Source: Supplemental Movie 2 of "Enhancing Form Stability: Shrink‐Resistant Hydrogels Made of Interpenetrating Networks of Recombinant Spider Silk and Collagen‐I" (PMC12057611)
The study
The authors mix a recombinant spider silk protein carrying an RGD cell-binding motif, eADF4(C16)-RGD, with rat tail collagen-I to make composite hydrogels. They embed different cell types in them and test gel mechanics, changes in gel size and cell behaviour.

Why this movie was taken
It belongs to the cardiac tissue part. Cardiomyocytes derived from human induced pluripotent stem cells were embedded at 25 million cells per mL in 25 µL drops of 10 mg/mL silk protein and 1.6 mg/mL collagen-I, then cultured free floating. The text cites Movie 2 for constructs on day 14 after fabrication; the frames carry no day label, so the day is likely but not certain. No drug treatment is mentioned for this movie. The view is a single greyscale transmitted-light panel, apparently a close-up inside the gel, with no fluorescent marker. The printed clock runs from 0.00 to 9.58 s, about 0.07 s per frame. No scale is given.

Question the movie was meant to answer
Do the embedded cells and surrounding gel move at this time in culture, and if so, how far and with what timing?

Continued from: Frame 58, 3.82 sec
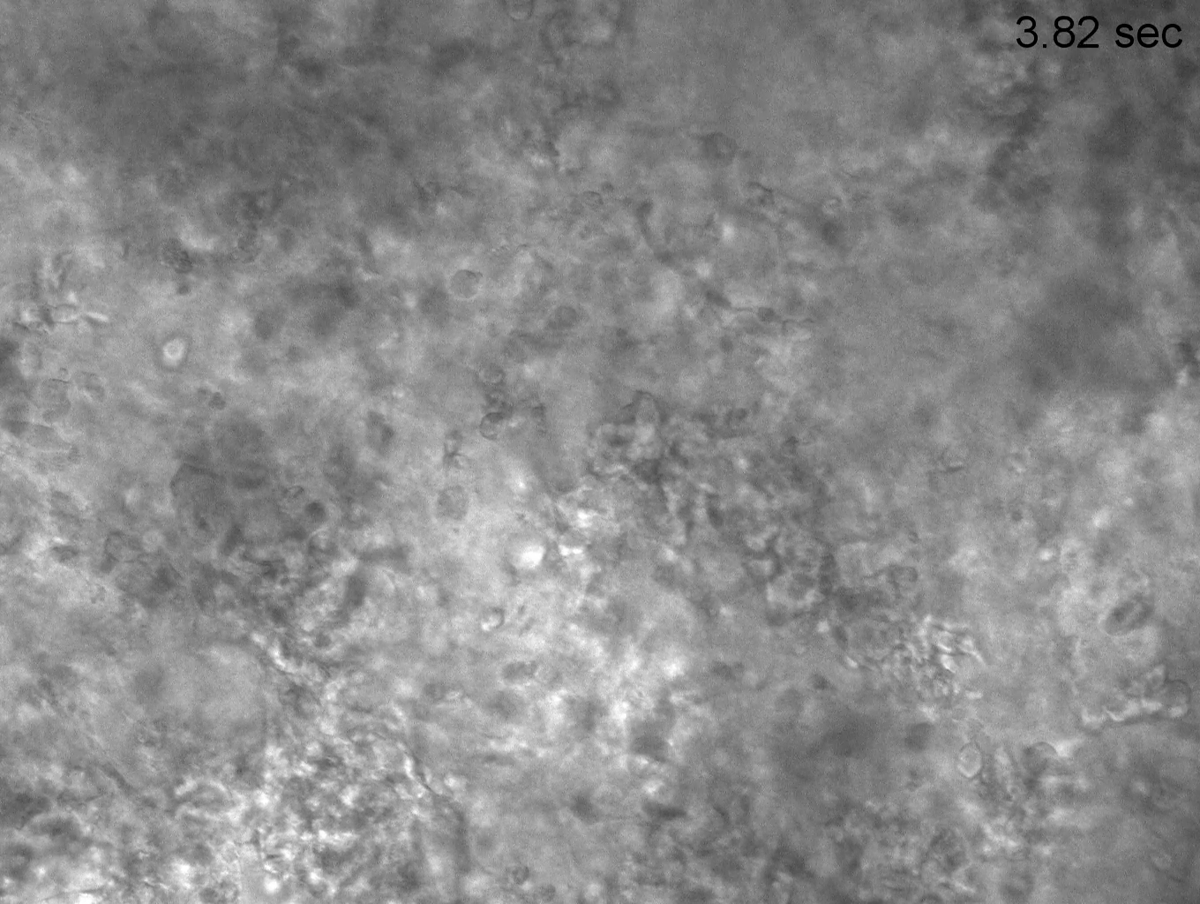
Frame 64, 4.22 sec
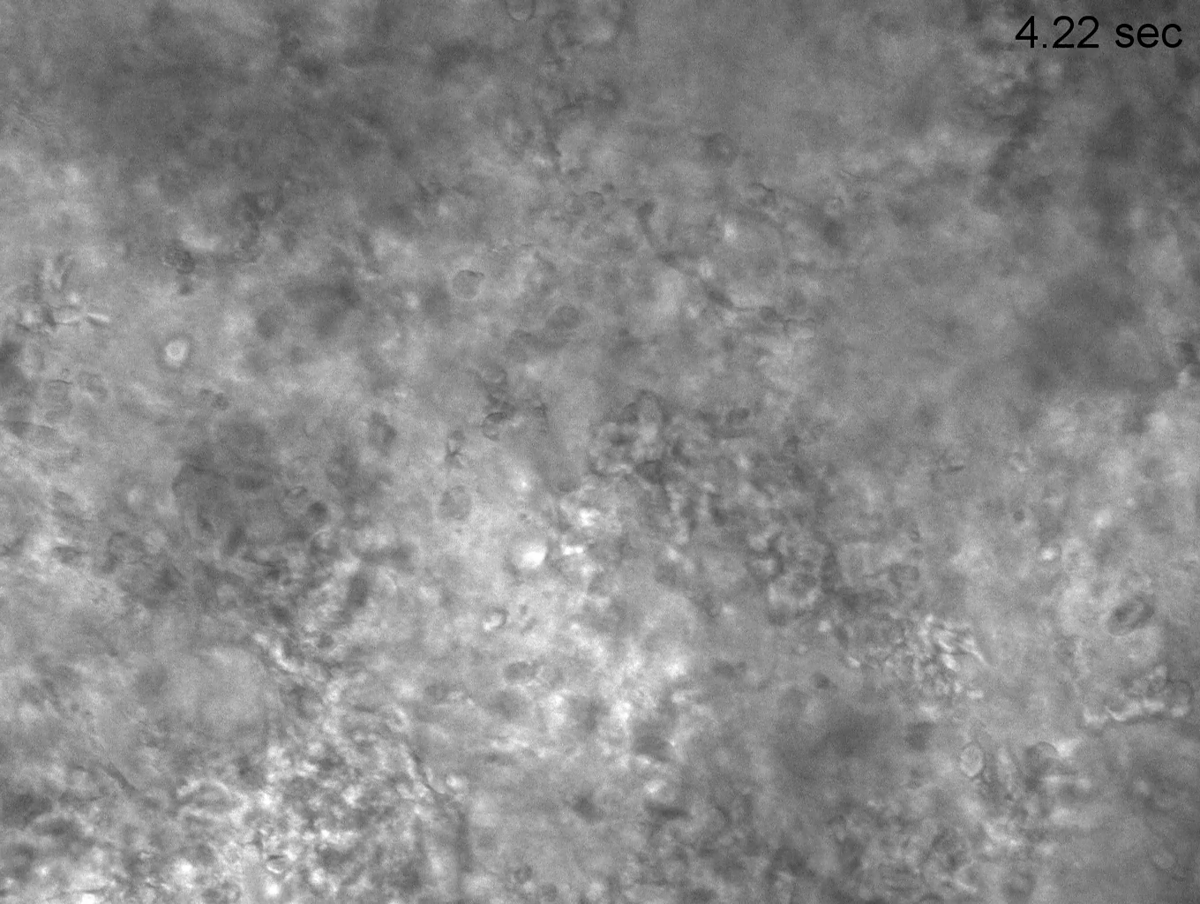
A second contraction has most likely just begun, ending the rest phase. Cells and matrix hold their positions until about 4.15 s, then by 4.22 s they shift together along the contraction path, by about 0.2% of the view's width on the left and about half that on the far right, while lower cells start to rise. The same unequal pull that marked the first stroke is therefore present from its start. The thin fibre beside the lower aggregate fades and a cell outline near the left dense patch softens, repeating the depth change that accompanied the first onset. The step is small, so the next frames must confirm it.

If so, onset to onset is about 2.2 to 2.3 s, or roughly 26 to 27 beats per minute. That is shorter than the 2.5 s I projected, so the rhythm probably varies slightly from beat to beat, although the phase match was approximate.

A quiet pause followed by an abrupt shared start fits spontaneous firing. In iPSC-derived cardiomyocytes, slow depolarisation by pacemaker currents and sarcoplasmic reticulum calcium release can bring the membrane to threshold without visible motion. Where this beat starts cannot be seen here.

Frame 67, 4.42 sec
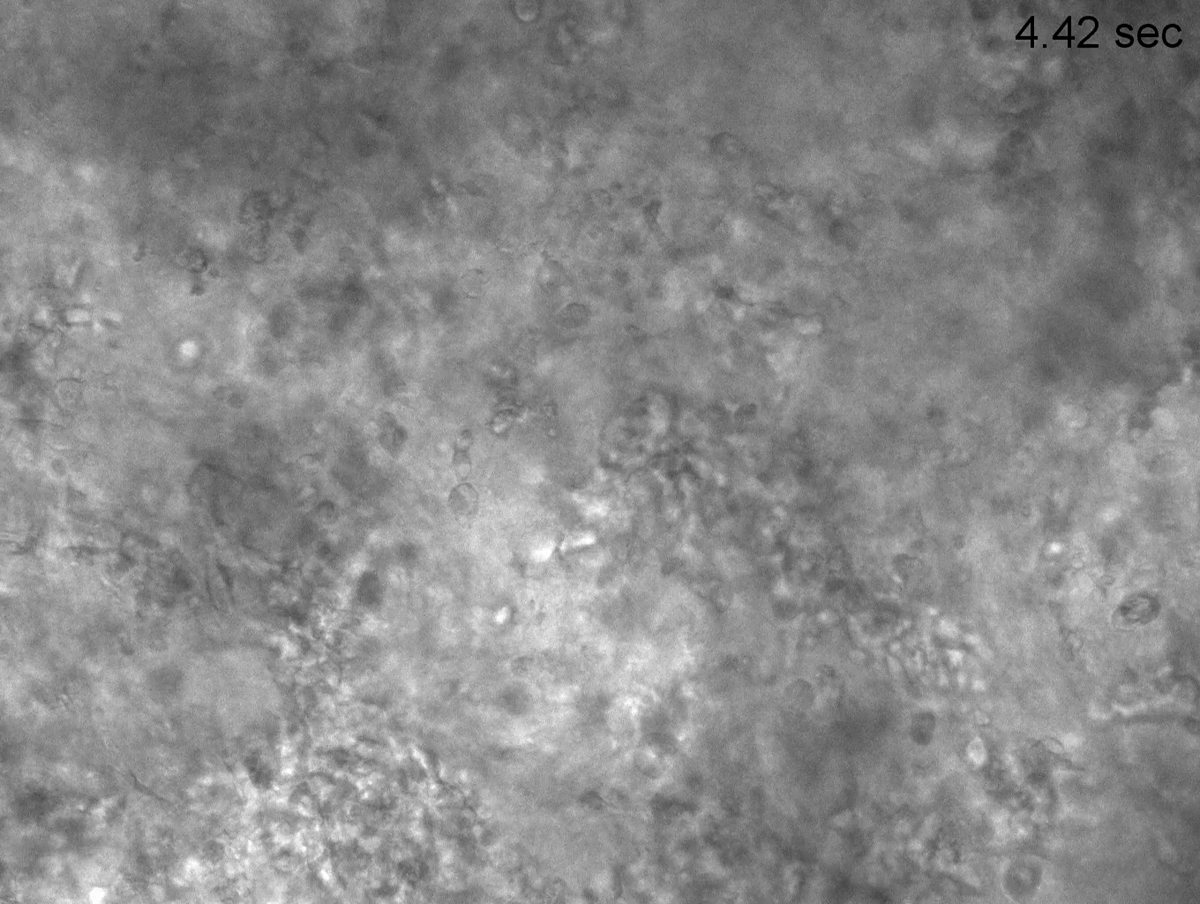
The second beat is confirmed, and the contraction is still building. From 4.22 to 4.42 s, cells on the left travel about 10 to 11 pixels sideways and those on the far right about 5. Right-side cells rise 5 to 7 pixels while the topmost dips slightly, so the tissue is converging again. Motion continues through 4.36 s without clear slowing, so peak displacement is not established.

The first beat showed nearly the same unequal pull at a similar time after onset, and its depth change also returns: the far-right rounded cell sharpens, the lower-centre one fades, and small rounded profiles above a central cell appear. The apparent lengthening of the bright streak is therefore probably a focus effect, not cell shortening.

Such repeatability suggests that the same contracting tissue is pulling through the same gel attachments, with each calcium release recruiting similar force. It also supports the onset interval of about 2.1 to 2.3 s, though two onsets cannot show regularity.

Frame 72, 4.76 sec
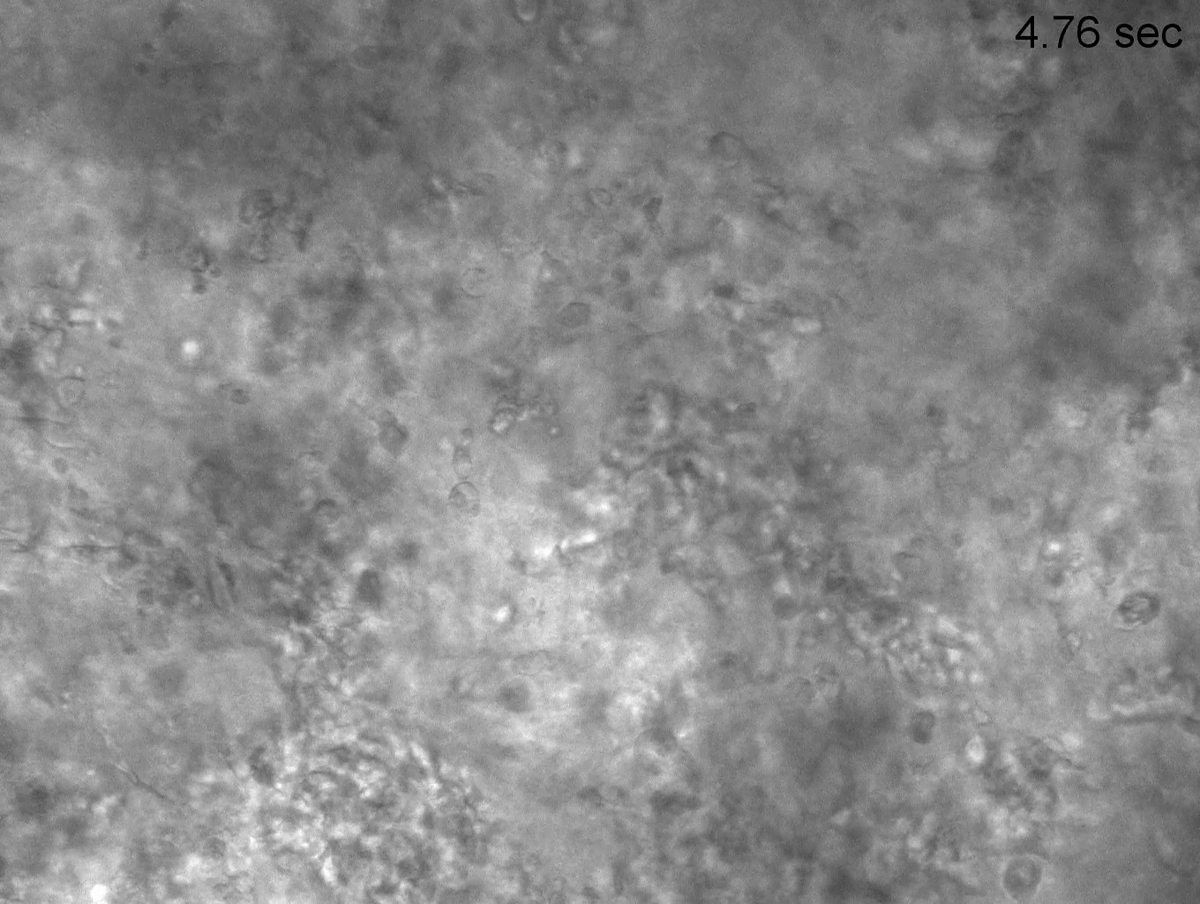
The second contraction has peaked and relaxation has begun. Cells on the left and in the centre advance only about 4 to 6 pixels beyond their 4.42 s positions, nearly stall around 4.56 to 4.62 s, and have slipped most of that distance back by 4.76 s. Time to peak is again roughly 0.4 s, and the peak-to-peak interval of about 2.2 to 2.3 s agrees with the onset timing.

The lag seen in the first beat also seems to recur. While sideways motion reverses, central cells keep a slight upward gain of 1 to 2 pixels. Depth remains displaced too: the left fibre and spindle-shaped profile are sharper than at 4.42 s, and a faint oval profile below the bright streak emerges near peak, then begins to fade.

Cytosolic calcium is probably falling and crossbridges detaching. Repetition of the lag makes random drift a poor explanation, but uneven relaxation and viscoelastic recoil both remain possible.

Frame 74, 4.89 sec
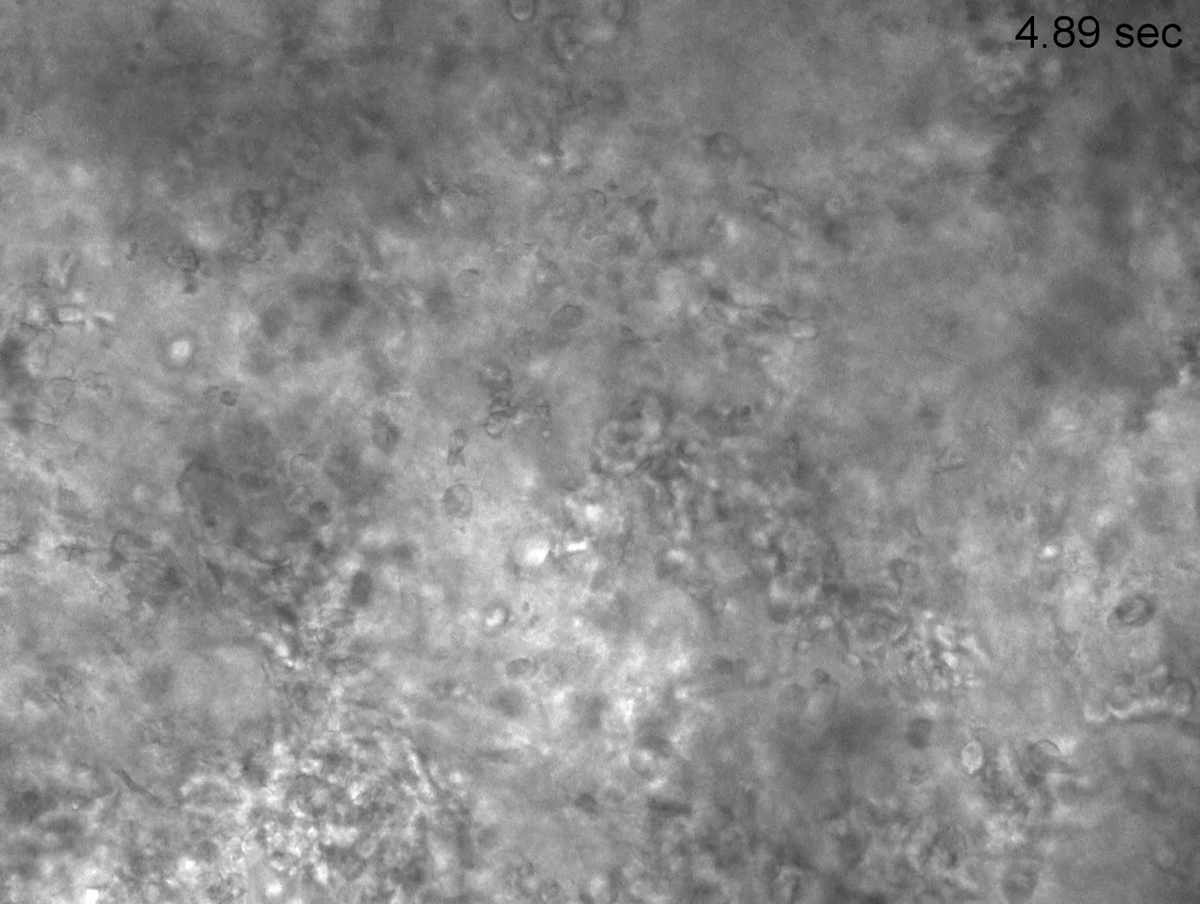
The second beat is in its fast relaxation phase, and the tissue is recoiling as it did in the first. Cells on the left slide back about 8 pixels, central ones 5 to 7 and the far-right cell about 4, all close to the first beat's values at the same delay after peak. Sideways recoil may already be easing after 4.82 s, though one-frame steps are too small to be sure.

Lower-right cells drop about 6 pixels while the topmost rises about 2, so the tissue drawn together is spreading apart. Depth recovers alongside: the cell beside the bright streak and the oval one in the lower centre re-emerge, while the left spindle-shaped profile fades.

Crossbridges are probably detaching as calcium falls, with the strained silk-collagen network helping to restore shape. The close match suggests similar force and relaxation in each beat, with little slippage of the attachments. It also puts the interval near 2.3 s, about 26 beats per minute.

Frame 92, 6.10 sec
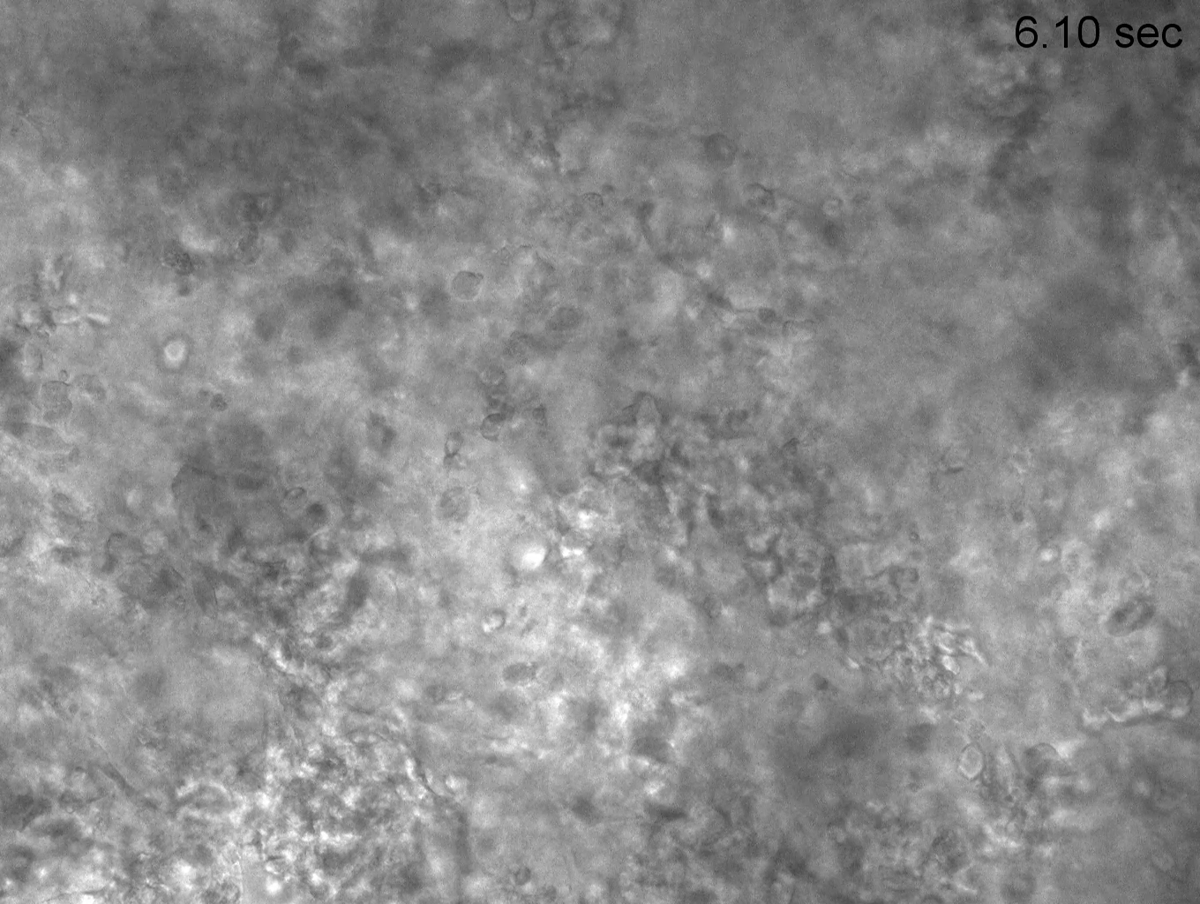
The gel has completed its second relaxation and is resting between beats. Cells on the left and in the centre drift only about 4 to 6 pixels further along the return path, and right-side cells mainly settle downward by about 4 to 5, while the topmost barely moves. Most of this slow tail is over by about 5.3 to 5.5 s, and cells then hold nearly still to 6.10 s. Depth recovers too: the rounded cell in the upper centre and the fibre beside the lower aggregate sharpen, while the far-right cell softens.

This is the third fast recoil with a slow tail, so viscous drag in the silk-collagen network, or a slow last phase of calcium removal, probably recurs every beat. Visible motion again lasts about 1.1 to 1.3 s, roughly half the cycle. During the quiet half, the cells have probably refilled their sarcoplasmic reticulum while pacemaker currents drift the membrane toward threshold. A steady rhythm predicts the next onset near 6.3 to 6.5 s.

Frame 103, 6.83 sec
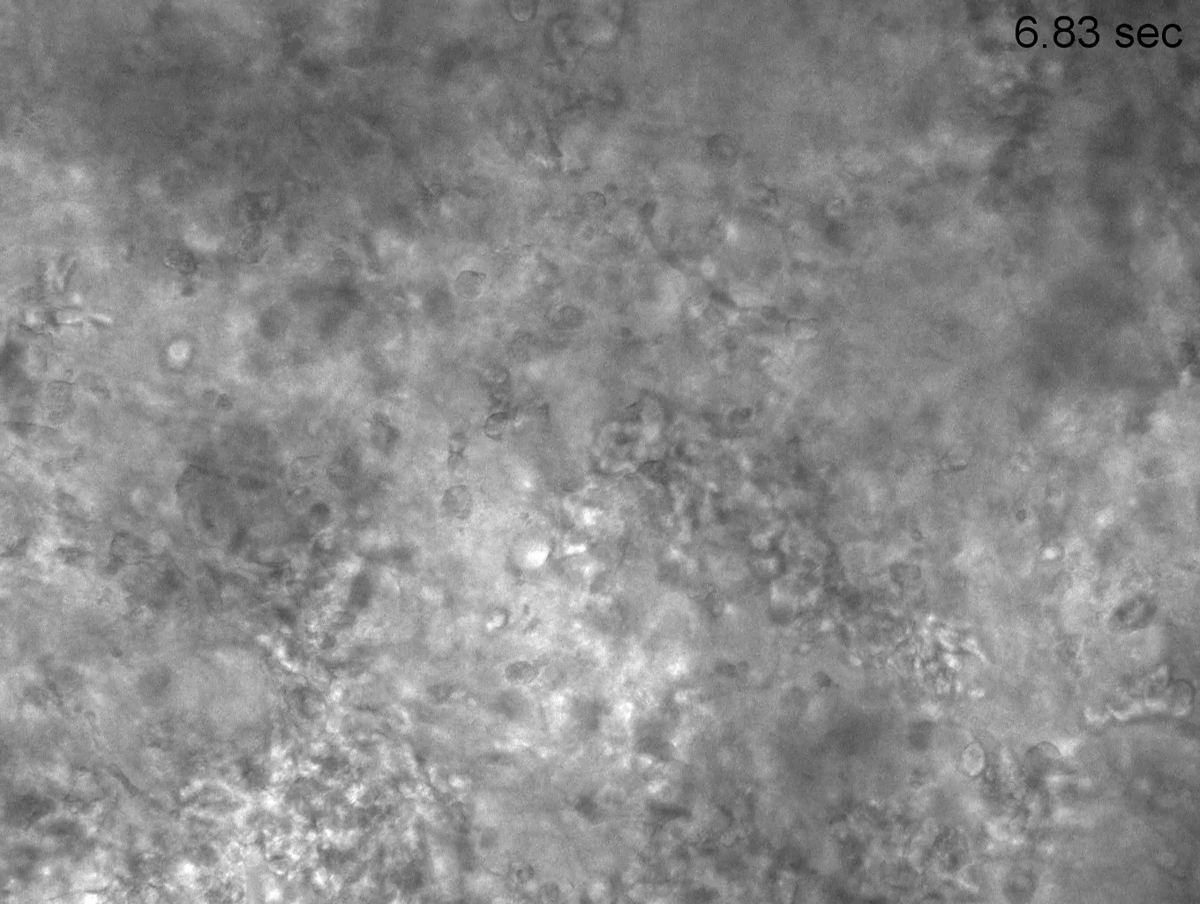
The cells have most likely begun a third contraction, but later than I predicted. Cells and matrix hold still through 6.70 s, make a first faint shift at 6.77 s, and by 6.83 s have moved along the contraction path by about 0.4 to 0.5% of the view's width on the left, 0.3% in the centre and 0.2% at far right, with right-side and lower cells also rising. The fibre beside the lower aggregate fades and the spindle-shaped profile at the left dense patch loses its outline, the same depth change that marked both earlier onsets.

My forecast of 6.3 to 6.5 s assumed a steady rhythm, which now looks wrong: this onset interval is about 2.5 to 2.6 s, against about 2.3 s before, or roughly 23 to 24 beats per minute. It is close to the 2.5 s inferred for the interval before the first full beat, so the previous interval may have been short as much as this one is long. The extra time falls mainly in the quiet phase, so the variation is in triggering rather than relaxation. Probably, pacemaker depolarisation or spontaneous calcium release took longer to reach threshold, a common irregularity in iPSC-derived cardiomyocytes. A blocked or very weak impulse during the pause cannot be excluded without an electrical or calcium signal.

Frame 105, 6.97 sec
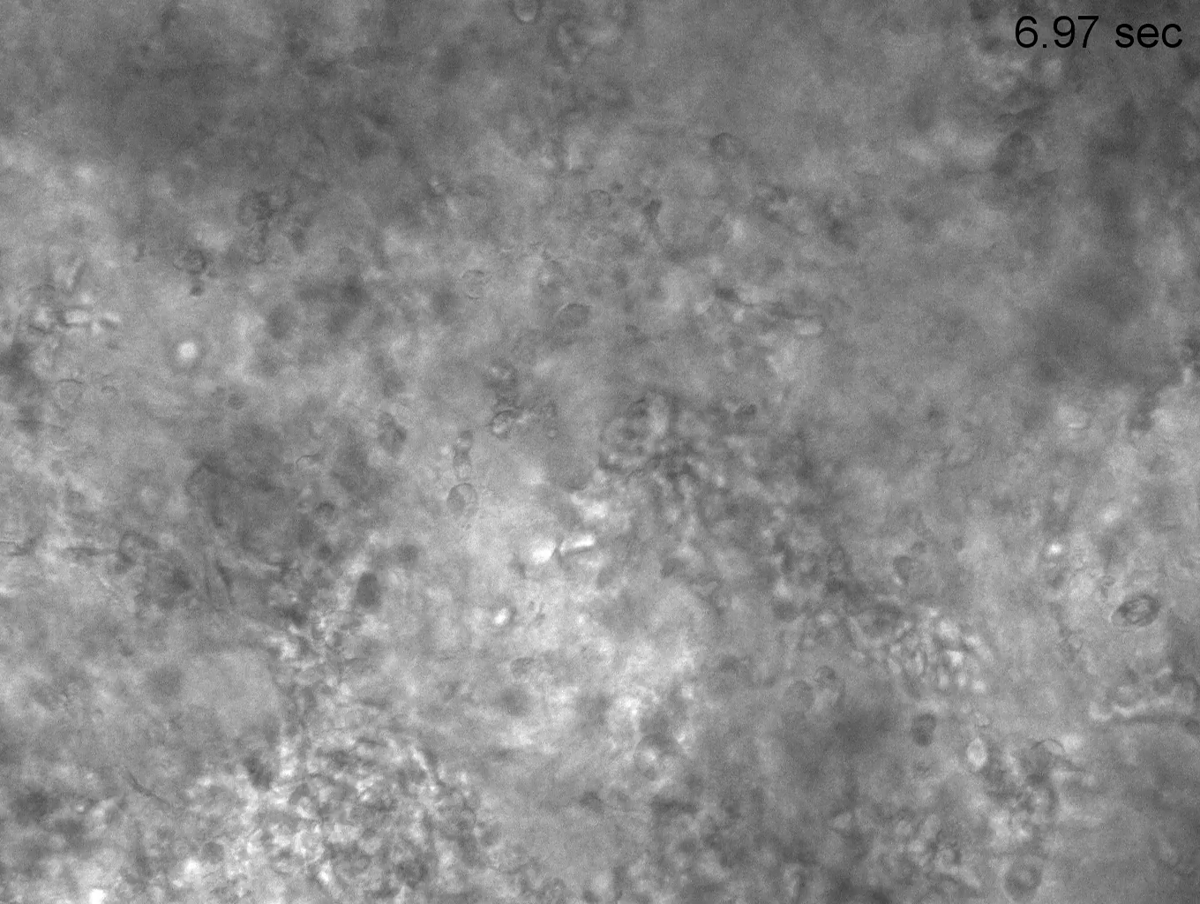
The third contraction is confirmed and still building, so the late start was a real beat. In 0.14 s, cells on the left travel about 7 to 8 pixels along the contraction path, central ones about 5 and far-right ones about 3. The oval lower-centre cell rises several pixels and right-side cells rise slightly, while the topmost dips by about 1, so the tissue is converging again. Motion shows no clear slowing, so the peak has not been reached. Depth shifts as before: the far-right cell sharpens, while the lower-centre oval fades.

The first beat gave about 4 to 9 pixels at the same stage, so the longer pause has not obviously changed the early stroke. That fits an irregular trigger acting on a stable contractile machinery: once a cell fires, calcium release probably recruits similar crossbridge force through unchanged gel attachments. Extra filling of the sarcoplasmic reticulum during the pause could still strengthen this beat, which its peak displacement will help test.

